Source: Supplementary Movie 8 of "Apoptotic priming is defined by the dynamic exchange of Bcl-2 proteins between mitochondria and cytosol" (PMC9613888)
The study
Bcl-2 family proteins can move between mitochondria and cytosol. The authors use photobleaching and photoactivation in live cells to follow anti-apoptotic Bcl-2 proteins, and test how these behave with different BH3-only proteins.

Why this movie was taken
It is one of a series in which Bcl-XL is filmed with a different BH3-only protein each time, here Noxa. The cells are mouse embryonic fibroblasts lacking Bax and Bak, transiently transfected. Green is Bcl-XL tagged with photoactivatable GFP, which lights up only after activation. Red is shared by two proteins: histone H2B-mRFP, marking the nucleus of transfected cells, and mCherry-Noxa, recognised by its mitochondrial localisation. A chosen region is activated with a 10 ms pulse of 405 nm laser. Single merged panel, spinning-disc confocal, 63x objective. The paper gives 5 s between images; the movie has 30 frames, with no clock or scale bar visible in the frames checked. The frame of activation is not stated.

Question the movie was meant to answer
After photoactivation, where is the green Bcl-XL signal, and how does it change with time in a cell expressing Noxa?

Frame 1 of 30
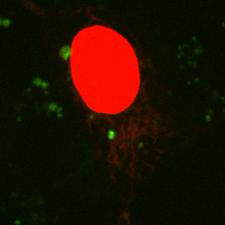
This fibroblast is an apoptosis circuit with its executioners removed: without Bax and Bak its outer mitochondrial membrane cannot be permeabilised in the usual way, so Bcl-XL can be followed without the cell dying by that route. From other work, Bcl-XL inserts in that membrane through a C-terminal tail but can also be moved back to the cytosol, while BH3-only proteins bind its groove and may alter that exchange. Noxa is a selective case, binding Mcl-1 strongly and Bcl-XL weakly, so it tests whether a poor partner leaves Bcl-XL free to move. Lighting up Bcl-XL in one small region will show whether those molecules stay on local mitochondria or spread through the cell.

The cell now appears to be in its pre-activation state. H2B marks a smooth, oval, uncondensed nucleus, with no sign of apoptosis. mCherry-Noxa lies on thin, faint strands gathered beside the nucleus and running outward, as expected of a mitochondrial network. Those strands carry no matching Bcl-XL signal, so the paGFP-tagged pool is probably present but still dark. The scattered round granules in the green channel do not follow the Noxa strands; they are probably autofluorescent lysosomes or similar vesicles, some perhaps in neighbouring cells, although a little pre-activated fusion protein cannot be excluded.

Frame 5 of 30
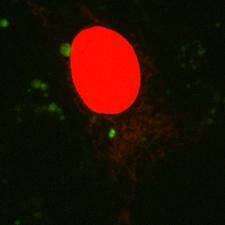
Bcl-XL remains dark through these roughly 20 seconds: no new signal appears on the Noxa-marked strands, in the cytosol around them or in any one patch. The activating pulse has therefore probably not yet been given, and these frames serve as a baseline. They show that the imaging light alone does not visibly convert the paGFP.

The cell itself is alive and moving inside. Noxa stays on the perinuclear strands while these bend and rearrange slightly, as mitochondria do when motors pull them along microtubules; their softer outlines could also reflect a small focus change. The nucleus stays smooth and uncondensed.

The round granules jostle over short distances, and several dim, including a small one among the Noxa strands that has almost disappeared. Bleaching of autofluorescent vesicle contents or movement out of the focal plane could explain this. Because they are present before activation, they should not be counted as activated Bcl-XL later.

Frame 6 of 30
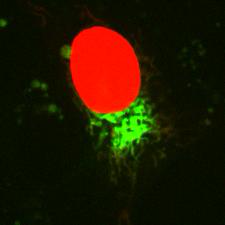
The activating pulse has now been given, and it shows that this cell already held a dense pool of dark Bcl-XL on its mitochondria. Within one interval, Bcl-XL lights up in a patch against the nucleus as a mesh of short, joined tubules, in the area where the Noxa strands were gathered. This supports the earlier guess that the tagged protein was present but unconverted, and it puts most of the visible Bcl-XL on membranes despite Noxa.

Fainter Bcl-XL also appears on strands extending out of the patch. Stray activating light could explain this, as could diffusion along continuous outer membranes or exchange through the cytosol; one frame cannot separate them. The thin cytosol beyond the network stays dark, but a very faint, fairly even rise appears over the whole nucleus, a few percent of the patch's brightness and extending to the end farthest from the patch. This could be a small soluble pool that spread within seconds into the nucleus or the thick cytoplasm above and below it, although blur from activated mitochondria outside the focal plane could add to it. Distant Noxa strands remain largely without Bcl-XL, leaving room to detect later transfer.

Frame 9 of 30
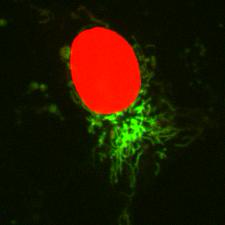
Bcl-XL is leaving the activated mitochondria and collecting on others, so part of its attachment to the outer membrane is probably reversible in this Noxa-expressing cell. Over about 15 seconds the bright patch loses at least a fifth of its brightness and thins into separate tubules, while Bcl-XL builds up first on nearby strands and then on distant ones, including Noxa-marked strands on the far side of the nucleus and at the cell's outer reaches.

Stray activating light, considered earlier, should have lit these strands at once, so the gradual rise argues against it as the main cause. Diffusion within continuous outer membranes probably helps near the patch, but short mitochondria that look separate also gain Bcl-XL, favouring release into the cytosol and recapture. In bleaching experiments on other fibroblasts without Bax and Bak, about half of mitochondrial Bcl-XL exchanged, with a half-time near 20 seconds (PMC3594749), which fits this speed. Connections out of focus remain possible, and sharper focus may exaggerate the gain. The cytosol beyond the network stays dark, as expected if the soluble pool is small and quickly recaptured.

Noxa remains on the strands that receive Bcl-XL, so it does not visibly lock Bcl-XL in place, consistent with their weak binding.

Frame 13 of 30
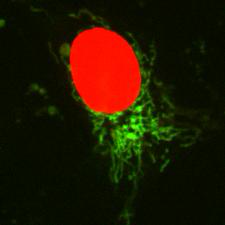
Bcl-XL keeps redistributing from the activated mitochondria to the rest of the network, now about 35 seconds after the pulse. The activated mesh fades and opens into separate tubules, while strands beside and beyond the nucleus gain Bcl-XL. The clearest case is the strand capping the far side of the nucleus, where Noxa dominated before and Bcl-XL is now obvious alongside it. Bleaching could add to the fading but cannot produce this gain.

The exchange is incomplete: the core is still brightest and distant strands are much weaker. Soluble protein would mix within seconds, so release from the membrane is probably the slow step, with quick recapture keeping the cytosol dark. Brighter nearby tubules may also receive Bcl-XL by diffusion along connected membranes.

Short, apparently detached mitochondria outside the mesh bend, straighten and turn while retaining Bcl-XL, so organelle movement and focus alter individual intensities. The nucleus remains smooth, with no visible apoptotic change.

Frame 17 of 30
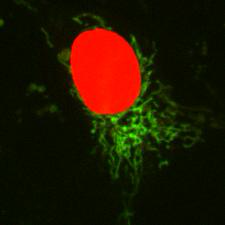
Bcl-XL is still moving outward, but unevenly: its gain is levelling off on mitochondria near the source and continuing on those farthest from it. About 55 seconds after the pulse, the activated mesh has lost about a sixth of the brightness it had 20 seconds earlier, along with most of its brightest clumps. Strands along the nuclear flank gain little more, whereas the strand capping the far side of the nucleus brightens by about half and the outer strands by about a fifth. The total Bcl-XL signal across the visible network falls by only a few percent, so bleaching probably explains little of the fading and redistribution most of it. The core need not become as dim as the periphery: mitochondria are packed and overlapping there, so it could stay brighter even after complete mixing. Some outlying strands still carry little Bcl-XL for their Noxa, so mixing is unfinished.

A short mitochondrion outside the mesh, apparently separate, stays straight for most of this interval, then bends into a hook while keeping its Bcl-XL. Together with the dark cytosol, this fits continual release and recapture that leaves most Bcl-XL membrane-bound despite Noxa. The nucleus remains uncondensed.

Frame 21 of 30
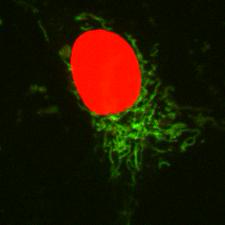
Bcl-XL appears to be approaching a steady distribution, about 75 seconds after the pulse, while the mitochondria carrying it keep moving. The farther strands gain a little more during the first 5 to 10 seconds of this interval and then level off, and the activated core loses about another tenth of its brightness and becomes more even. The total across the visible network fluctuates without a clear fall, so the core's loss probably reflects the last net transfer and loosening of overlapping tubules, with bleaching a minor part. A steady pattern does not mean exchange has stopped; release and recapture probably continue but nearly balance, which this movie cannot show once the recipients are lit.

Tubules beyond the core straighten and regroup, and the small hooked mitochondrion opens into an arch, still carrying Bcl-XL. On the other side of the nucleus, a thin mitochondrion straightens and shifts outward without losing its Bcl-XL. The farthest extension fades and blurs, more likely by dropping out of focus than by selective release. The cytosol stays dark, so Noxa has not visibly driven Bcl-XL off the mitochondria, and the nucleus remains uncondensed.

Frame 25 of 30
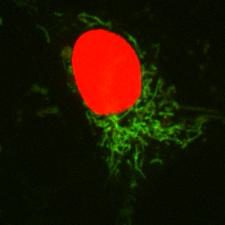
Bcl-XL's distribution barely changes over these 20 seconds, now about 95 seconds after the pulse, which strengthens the case that exchange between mitochondria is near balance. The activated core loses its last strong clumps and becomes slightly dimmer and more even, but strands on the far side of the nucleus do not brighten in step. Residual transfer, bleaching and loosening of overlapping tubules could all contribute to that small loss.

The mitochondria themselves keep remodelling, probably through transport along microtubules. The loop at the network's outer edge collapses and draws out into a longer strand, the apparently separate arch flattens and shifts toward the core, and the strand capping the nucleus spreads into a fork. Each keeps its Bcl-XL, so these shape changes do not visibly disturb its membrane association.

Bcl-XL remains on the strands with no visible cytosolic build-up, giving no sign that Noxa displaces it, and the nucleus stays uncondensed.

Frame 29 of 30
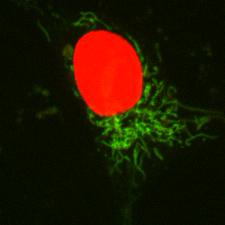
Bcl-XL stays on the mitochondria in a nearly settled distribution, about 115 seconds after the pulse, while the organelles themselves are repacked. Tubules at the core's edge away from the nucleus draw together over the last 10 seconds or so, and a bright clump reappears there. No new Bcl-XL was activated, so this local gain probably comes from overlapping tubules or focus. The loss of clumps I described earlier may therefore partly have been loosening of the network, making core brightness a poor measure of remaining transfer.

The apparently separate arch flattens, then turns as a straight rod and moves nearer the core, still carrying Bcl-XL. The outermost strand extends outward, and the one capping the nucleus folds into a loop.

The cytosol remains dark and the nucleus uncondensed. Bcl-XL thus moved between mitochondria without visible displacement by Noxa, although Noxa's faint signal leaves its dose uncertain, and whether it changes the exchange rate needs comparison with cells lacking it.

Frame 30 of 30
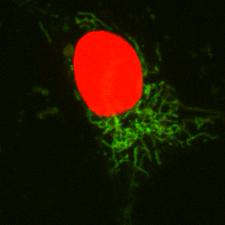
Bcl-XL ends the movie still on mitochondria and still spread through the network, about two minutes after the pulse, with no further net transfer visible in this last 5 seconds. The clump that had reappeared at the core's outer edge already loosens and dims a little, while distant strands do not brighten. Such a quick reversal fits tubules packing and unpacking, or shifting in focus, better than binding and release of Bcl-XL.

The mitochondria keep moving: the folded strand capping the nucleus rearranges, the rod outside the core turns slightly, and a thin tubule beyond the core swings outward, all still carrying Bcl-XL.

The cytosol remains dark and the nucleus uncondensed. Overall, Bcl-XL redistributed mostly within the first minute, probably through release and recapture plus some diffusion along connected membranes, and Noxa neither visibly trapped it nor drove it off. A small effect of Noxa on the rate remains possible.

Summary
Bcl-XL sits in the outer mitochondrial membrane but can leave it and rebind, and this movie follows that traffic in a fibroblast without Bax and Bak, expressing Noxa. For the first 20 seconds the paGFP-tagged Bcl-XL is dark and mCherry-Noxa faintly marks the mitochondria. The pulse falls between about 20 and 25 seconds. Bcl-XL then lights up on a dense mesh beside the nucleus. Over roughly the next minute that mesh loses about half its brightness while mitochondria along and beyond the nucleus gain Bcl-XL, those capping its far side last. The total across the network changes much less, so this is mainly redistribution, not bleaching. Release into the cytosol and quick recapture probably carry much of it, with diffusion along connected membranes adding nearby. From about 75 seconds after the pulse until the end, at two minutes, the distribution changes little, probably because release and recapture nearly balance. The mitochondria keep bending, moving and repacking while carrying Bcl-XL. No cytosolic build-up appears, and the nucleus stays uncondensed, so the cell shows no sign of dying.

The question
After activation, Bcl-XL is on mitochondria, first mainly in the activated mesh (frame 6) and later through much of the network. Distant strands gain it between frames 6 and about 19. Frames 21 to 30 show little further transfer. The movie answers clearly where Bcl-XL is and that it redistributes, but only partly how, because focus and membrane continuity are not controlled. The paper's companion movies help with Noxa's effect. With Bcl-XL alone, the activated patch falls to about 42% of its first brightness by 95 seconds and distant mitochondria light up; with Noxa it falls to about 43% and they light up too. With tBid, Bim, Puma or Bad the patch keeps about 56 to 83%, and distant mitochondria gain little. Noxa therefore leaves Bcl-XL about as mobile as it is alone, as a weak partner would predict. This compares one cell per condition with clipped starting brightness, mitochondria are rounder in some of those cells, and Noxa is fainter than the other BH3-only proteins as displayed, so a dose effect or a small change in rate is not excluded.

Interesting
Apparently isolated mitochondria outside the mesh brighten within about 10 seconds of activation (frames 6 to 8). This could mean delivery through the cytosol, or hidden connections and brief fusion. I am moderately confident of cytosolic delivery, because Bcl-XL recovered on bleached mitochondria with a half-time near 20 seconds in other cells while a mitochondrial marker did not (PMC3594749). Testing it here would need fusion-deficient cells, a matrix photoactivatable marker, and a tail-anchored protein that does not shuttle.

A very faint, fairly even rise appears over the whole nucleus as soon as Bcl-XL is activated (frame 6). A similar rise occurs in the companion cell with Bcl-XL alone and is nearly absent far from the patch with tBid or Puma. It may be the small soluble pool that carries the exchange. Confidence is low, since out-of-focus mitochondria above or below the nucleus could contribute. Z-stacks and a Bcl-XL lacking its tail would test it.

Thin Bcl-XL-bearing strands follow the nuclear edge (frames 25 and 30). They are probably mitochondria pressed against the nucleus, but could include endoplasmic reticulum or nuclear envelope, where Bcl-XL has been reported in other cells. Confidence is low, since the strong nuclear signal obscures the boundary. ER and matrix markers, with z-stacks, would separate these.

Mitochondria crowd on one side of the nucleus throughout, with fewer elsewhere. This may reflect the microtubule-organising centre, or clustering caused by overexpressed Bcl-XL or Noxa. The asymmetry is clear but its cause is not. Centrosome labelling, untransfected neighbours and expression titration would test it.

